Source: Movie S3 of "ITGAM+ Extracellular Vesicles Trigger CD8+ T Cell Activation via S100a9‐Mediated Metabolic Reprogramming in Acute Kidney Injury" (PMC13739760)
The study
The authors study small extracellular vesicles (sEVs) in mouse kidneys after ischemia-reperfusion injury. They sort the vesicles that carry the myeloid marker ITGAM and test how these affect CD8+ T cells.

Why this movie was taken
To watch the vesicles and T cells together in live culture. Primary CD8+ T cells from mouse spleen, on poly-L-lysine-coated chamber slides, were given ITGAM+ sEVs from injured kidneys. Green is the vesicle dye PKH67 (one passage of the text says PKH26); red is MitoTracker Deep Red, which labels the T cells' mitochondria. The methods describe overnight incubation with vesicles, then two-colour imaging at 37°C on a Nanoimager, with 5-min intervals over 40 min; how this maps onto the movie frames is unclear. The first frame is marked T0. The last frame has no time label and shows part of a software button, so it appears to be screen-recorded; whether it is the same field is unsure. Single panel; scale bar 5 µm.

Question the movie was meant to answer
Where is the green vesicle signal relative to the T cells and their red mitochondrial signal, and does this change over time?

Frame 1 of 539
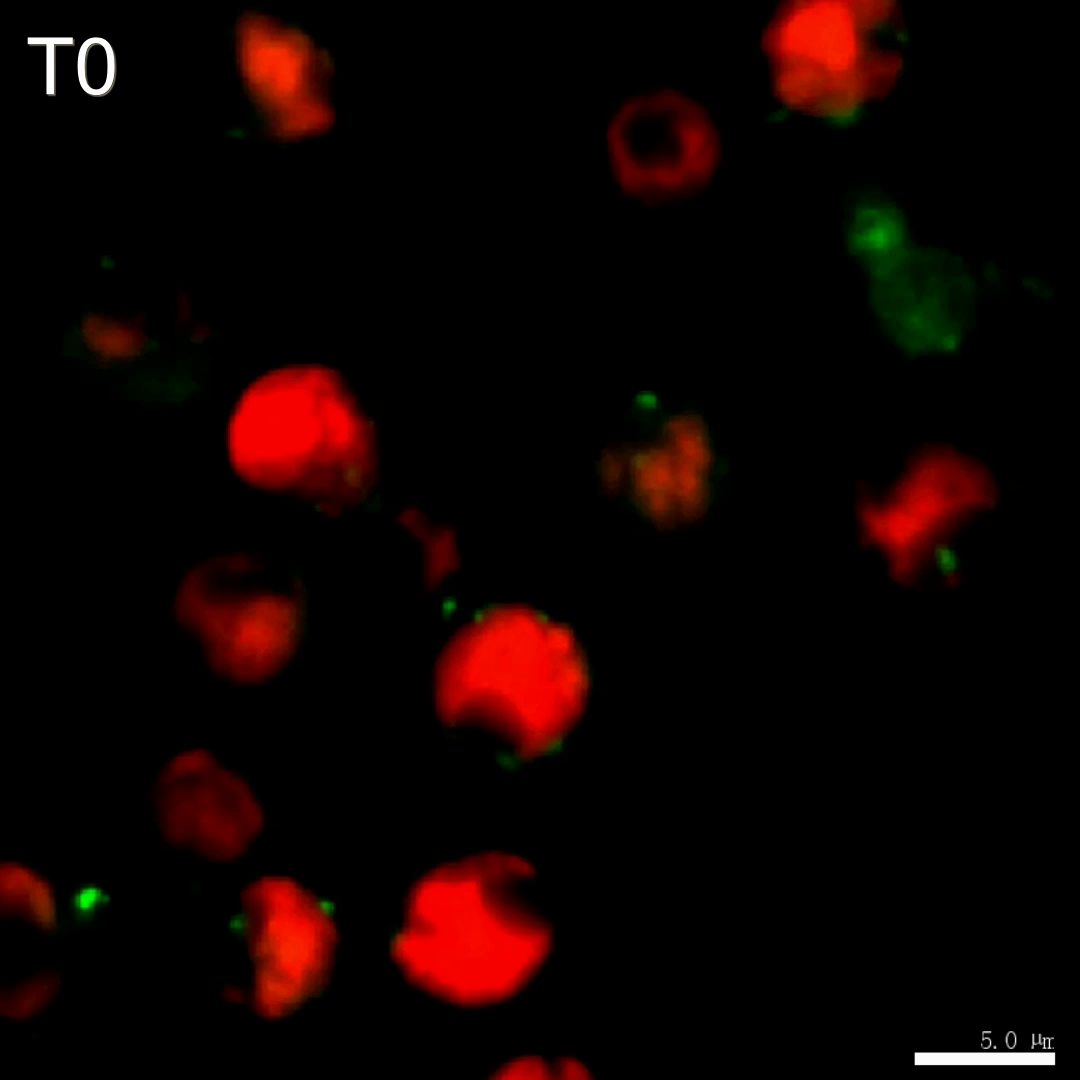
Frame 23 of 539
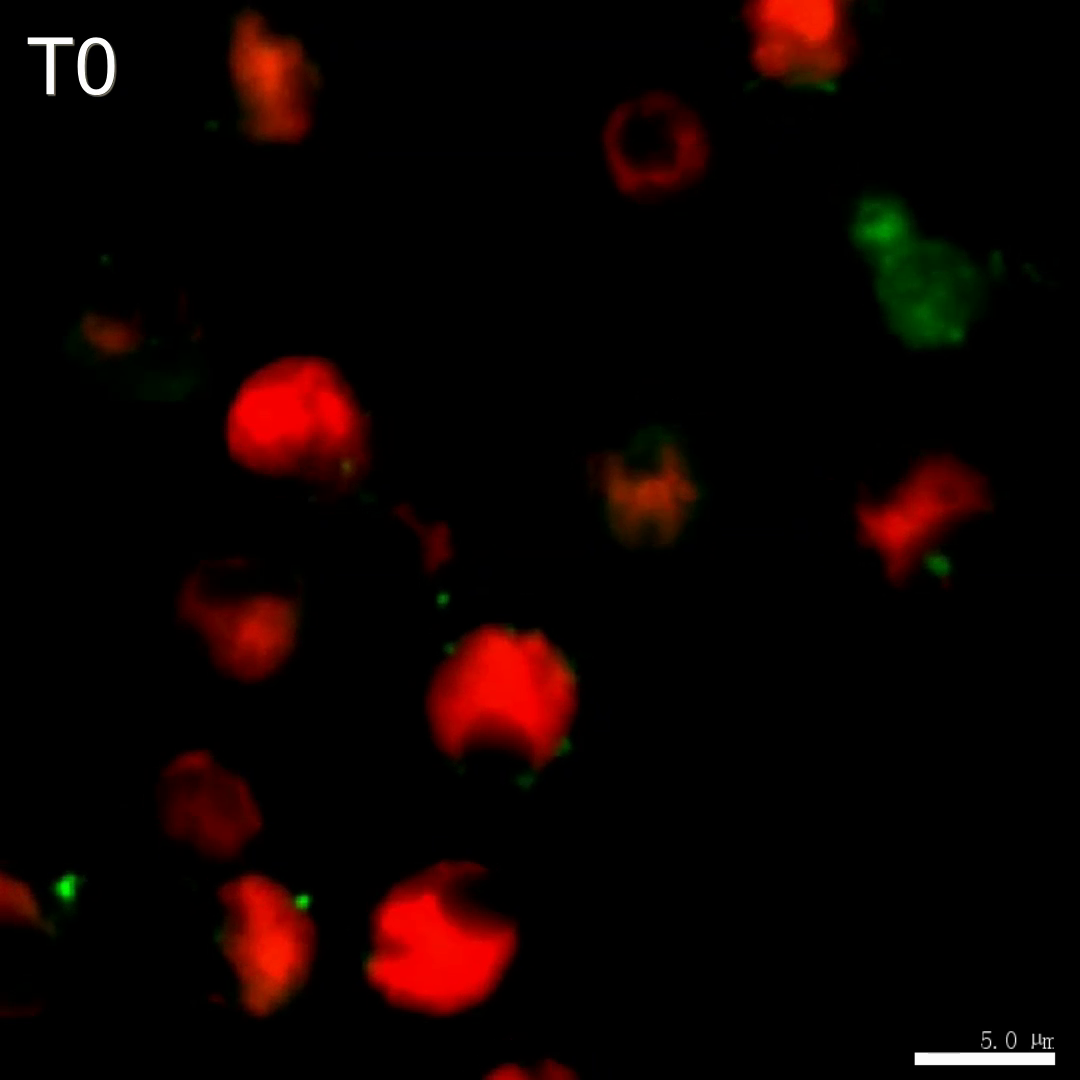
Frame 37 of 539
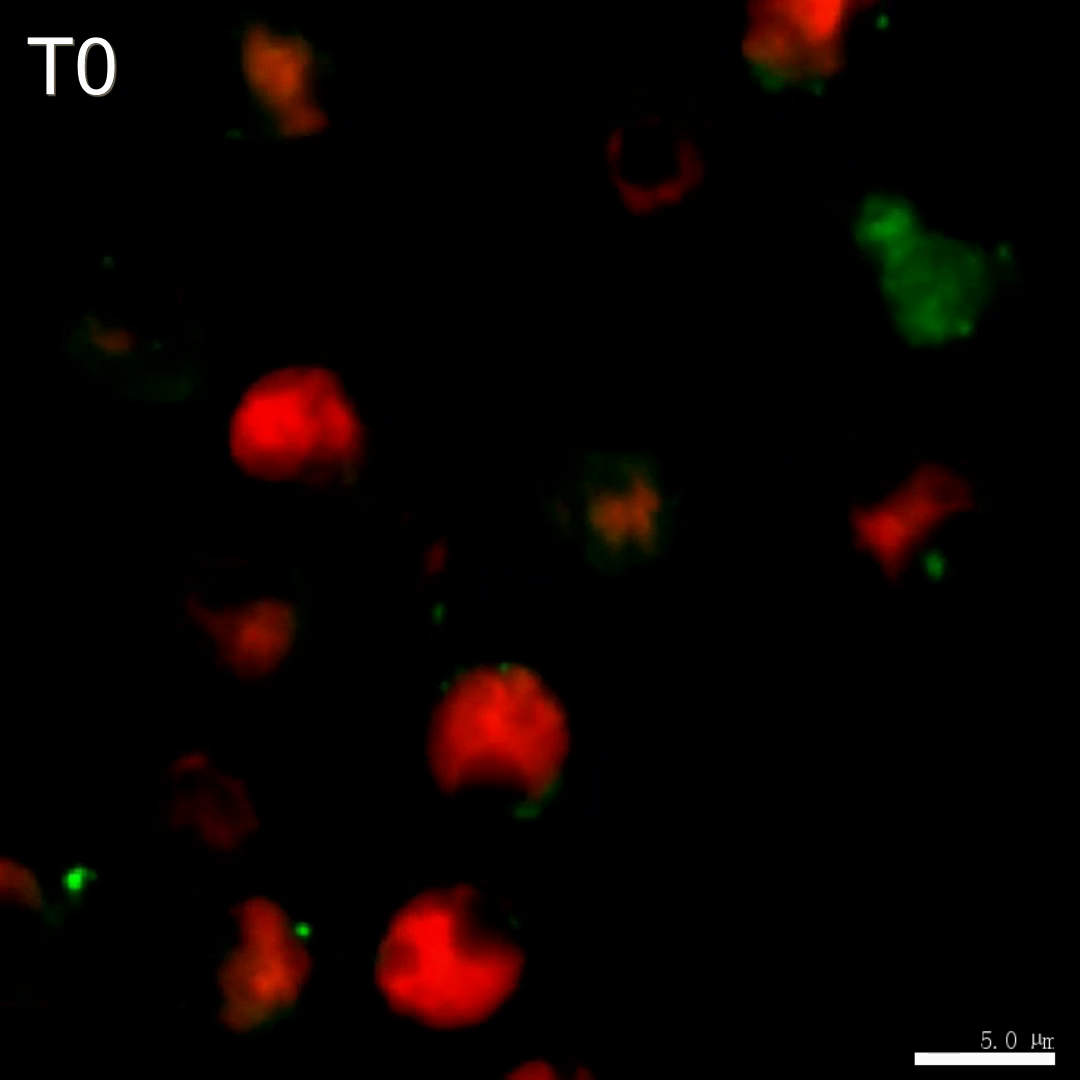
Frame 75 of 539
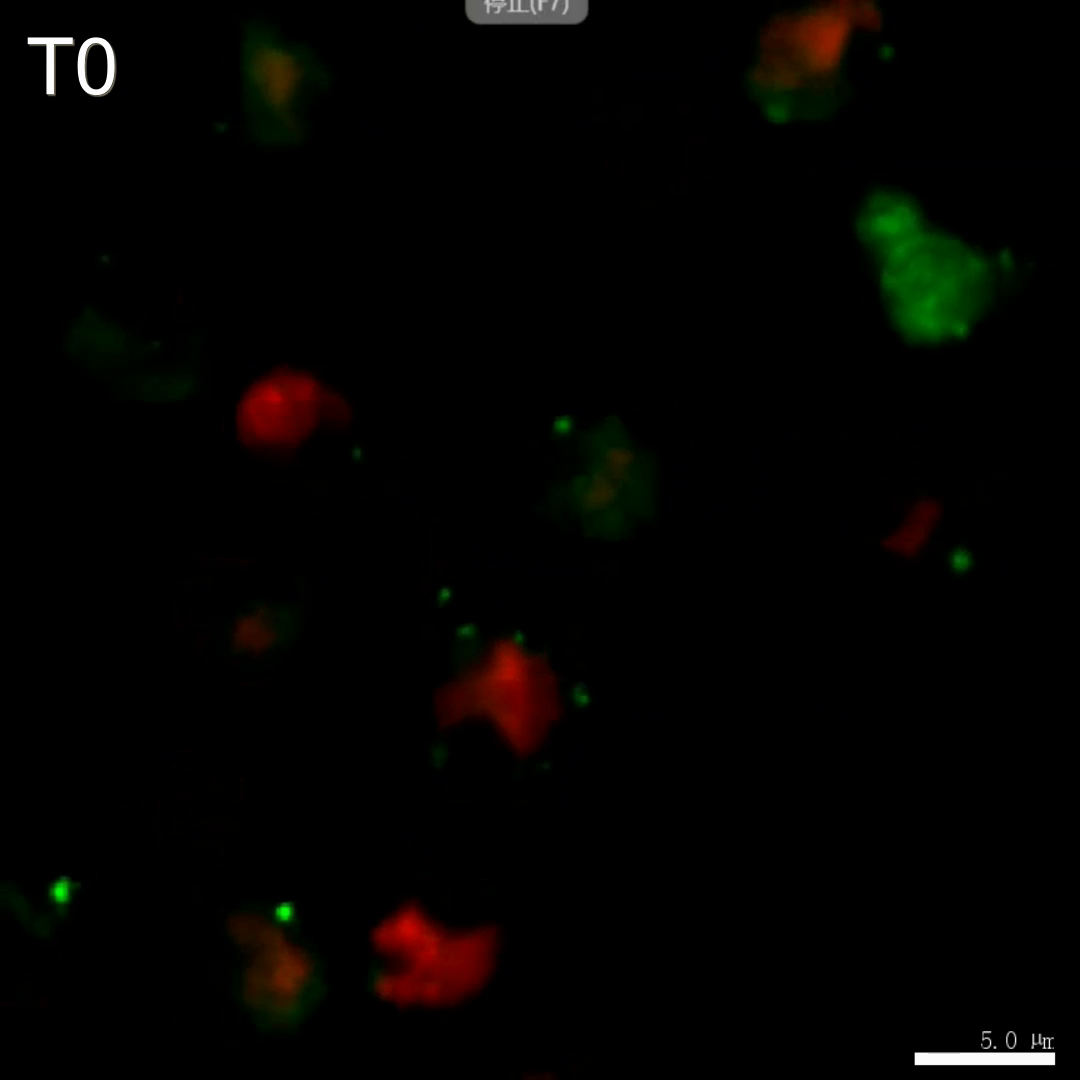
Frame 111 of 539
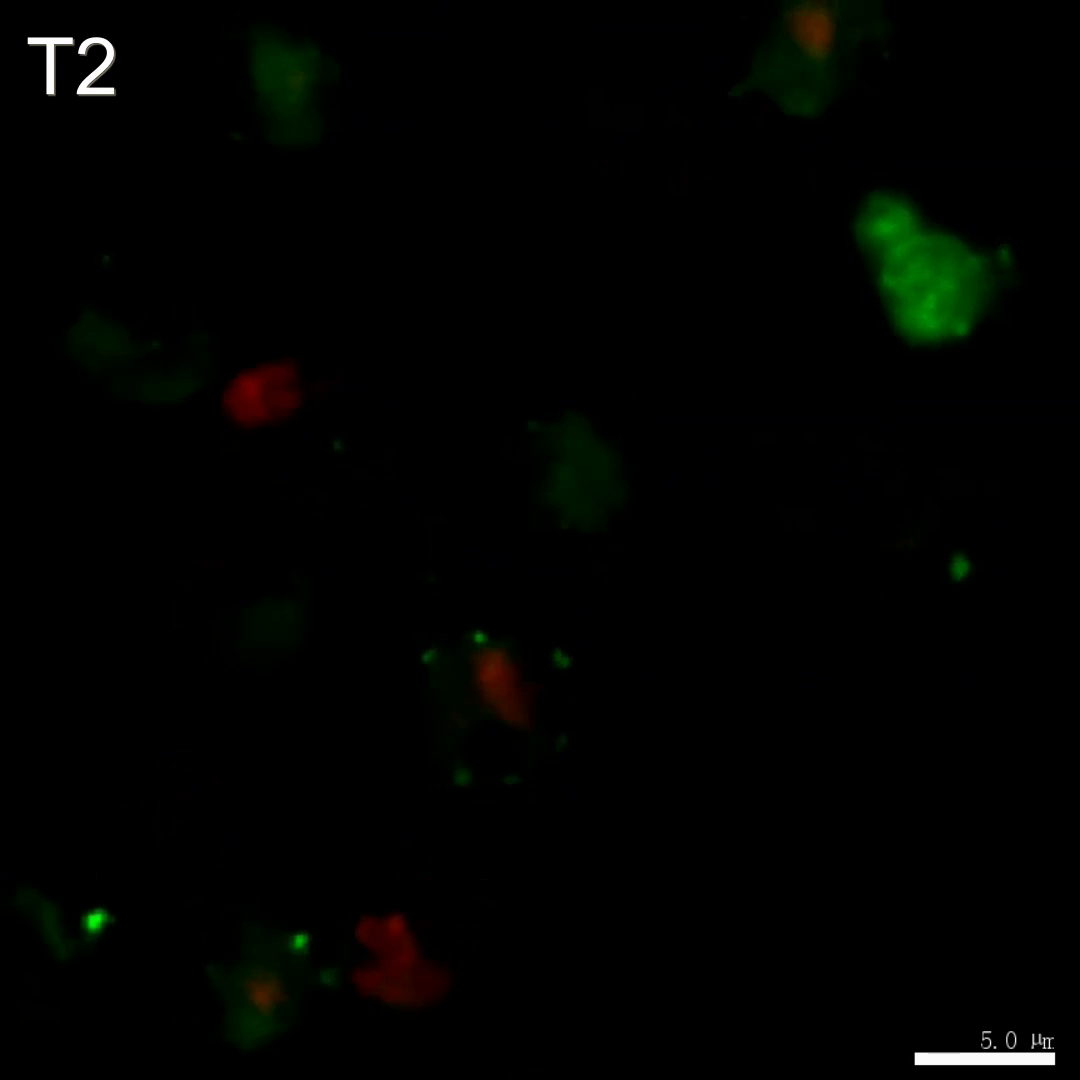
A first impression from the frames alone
The lobed body's PKH67 rises under imaging in each clip while red fades. Seen: at T0 its main part brightens about threefold (frames 1-111) while its lobe and the T cells do not. In later clips it opens textured (frames 113, 219, 323, 427) and becomes brighter and purer green once live imaging starts (125, 246, 341, 453). From T4 its red falls in the same steps. The texture returns at each cut, so steady filling by dye, as the notes proposed, does not easily explain the pattern. Inference: light may relieve self-quenching of densely packed PKH67, or reduced transfer to a fading red dye may restore it; spectral overlap is weak and T0 shows little red there. Light-driven membrane failure or focus remain possible. If dequenching is real, PKH67 brightness is not a linear measure of vesicle load.

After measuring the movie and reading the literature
One dye-packed body brightens while being filmed
In one of five clips, the main part of a single heavily dyed body becomes two to three times greener while its lobe and 11 of 11 nearby T cells do not; three later clips show only a small step across missing footage, and the cause is untested.

Causal tests come first, because none can be run here: no green-only control, dark interval, z-stack, lifetime, viability dye or raw counts. What follows is one body in one movie.

Among the T cells lies a lobed body full of green vesicle dye, perhaps a dying cell or an aggregate; nothing identifies it. In the first clip its main part brightens 2.2 to 2.8 times, depending on the measure. Its lobe rises only 10% and a separate bright spot does not rise. None of 11 T cells brightens more than 1.15 times, although one grows in green area by half and seven are dim. A gain change is therefore unlikely.

That visible rise occurs in 1 of 5 clips. The other four open frozen and then jump across missing footage, with cells moved and T-cell red down about 33-43%. Unsaturated parts of the body are brighter after 3 of 4 jumps; T6 shows no rise, and the T4 gain almost vanishes once the images are aligned. Live footage afterwards is essentially flat in all four, though partly saturated. T6 is about threefold greener throughout, so texture returning at cuts says little.

Two explanations are about equally likely. Dense dye may spread or lose its self-quenching under light: PKH67 dims at high loading, related dyes brighten when membranes are disturbed, and the body's total green doubles. Or the thick body may tilt or settle into the lit layer: its edges and texture soften and its outline grows. The dense lobe, where unquenching should be strong, hardly changes, which counts against the first. Energy transfer is unlikely at T0, where the body shows almost no red. Arrival of many vesicles looks unlikely if each burst lasts seconds, as a control legend suggests, but this movie's frame time is unstated.

The body's red also fades faster than T-cell red of equal brightness: 35 of 35 comparisons at T4 and T6, 23 of 28 at T8, and 20 of 21 in later live footage. These come from one body and seven cells, and the cause is untested.

The paper's text read here does not mention any of this. Figures 8E and S8 could not be displayed. Nearest opened work is PKH67 quenching on vesicles; what remains new is a single body brightening during imaging. The lesson is modest: in this movie, green brightness is not a safe count of vesicles.

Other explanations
1. Focus, tilt or settling of the thick body into the illuminated layer, about 40%, as likely as the leading explanation. For: softening edges, above-threshold outline +37%, drift. Against: 11 T cells and one spot do not follow, and the rise is nearly smooth and one-way. Needs z-stacks; cannot be run.
2. Light-driven membrane failure with entry of free dye, about 10%; not separable. Needs a viability dye.
3. Restored energy transfer as red fades, about 4% at T0. For: green rises as red falls at T4 and T8, and the body's red fades unusually fast. Against: almost no displayed red in the body at T0, where green rises most; at the unfreezes pixel changes in green and red correlate positively in 4 of 4 (r 0.25, 0.30, 0.36, 0.65), though motion and saturation weaken this.
4. Red dye converting to green, about 2%. Against: red-rich T cells do not brighten; converted products of other red dyes were 20-100 times dimmer than common green dyes.
5. Display rescaling within T0, about 2%: not shared by 11 T cells, but most are dim and an unknown black level could hide a small change. Rescaling does contribute across cuts, clearly at T6.
6. Overlay in which red hides green: under 2% at T0, no red in the body there.

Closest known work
Nearest opened: PMC10390660 (relevant passage): PKH67 and PKH26 fluorescence on vesicles falls above 2 uM, attributed to aggregation quenching. Same dye, no illumination-driven rise in the passage read. PMC12854627 (passages): DiI, DiO and DiD in vesicles dequench with detergent; related dyes, different trigger. PMC11543600 (passages): illumination partly bleaches densely labelled antibodies and relieves quenching, seen as longer lifetime; same principle, other dyes. PMC5699187 (passages): PKH67 uptake confounded by non-vesicle carriers; same caution. PMC9986866 and PMC8161535: abstract openings only. What is left as new: one PKH67-rich body whose green rises during two-laser imaging, cause unknown, and its faster red fading. Neither is established beyond this one body.

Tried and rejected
Fixed windows first made the lobe rise 1.7x because the main part drifted in; tracking gave 1.1x. One registration placed the main window half on background and was discarded. 'Faster red fading in every comparison' (4 cells) did not survive 7 cells at T8: 5 of 28 comparisons went the other way, and one of 21 in live footage was a tie. Apparent red recovery between clips in the same T cells (summed red 44.9 at T2 end, 399.7 at T4 start) could be dark recovery or display reset; unresolved. Searches for light-driven PKH67 brightening gave no direct match.

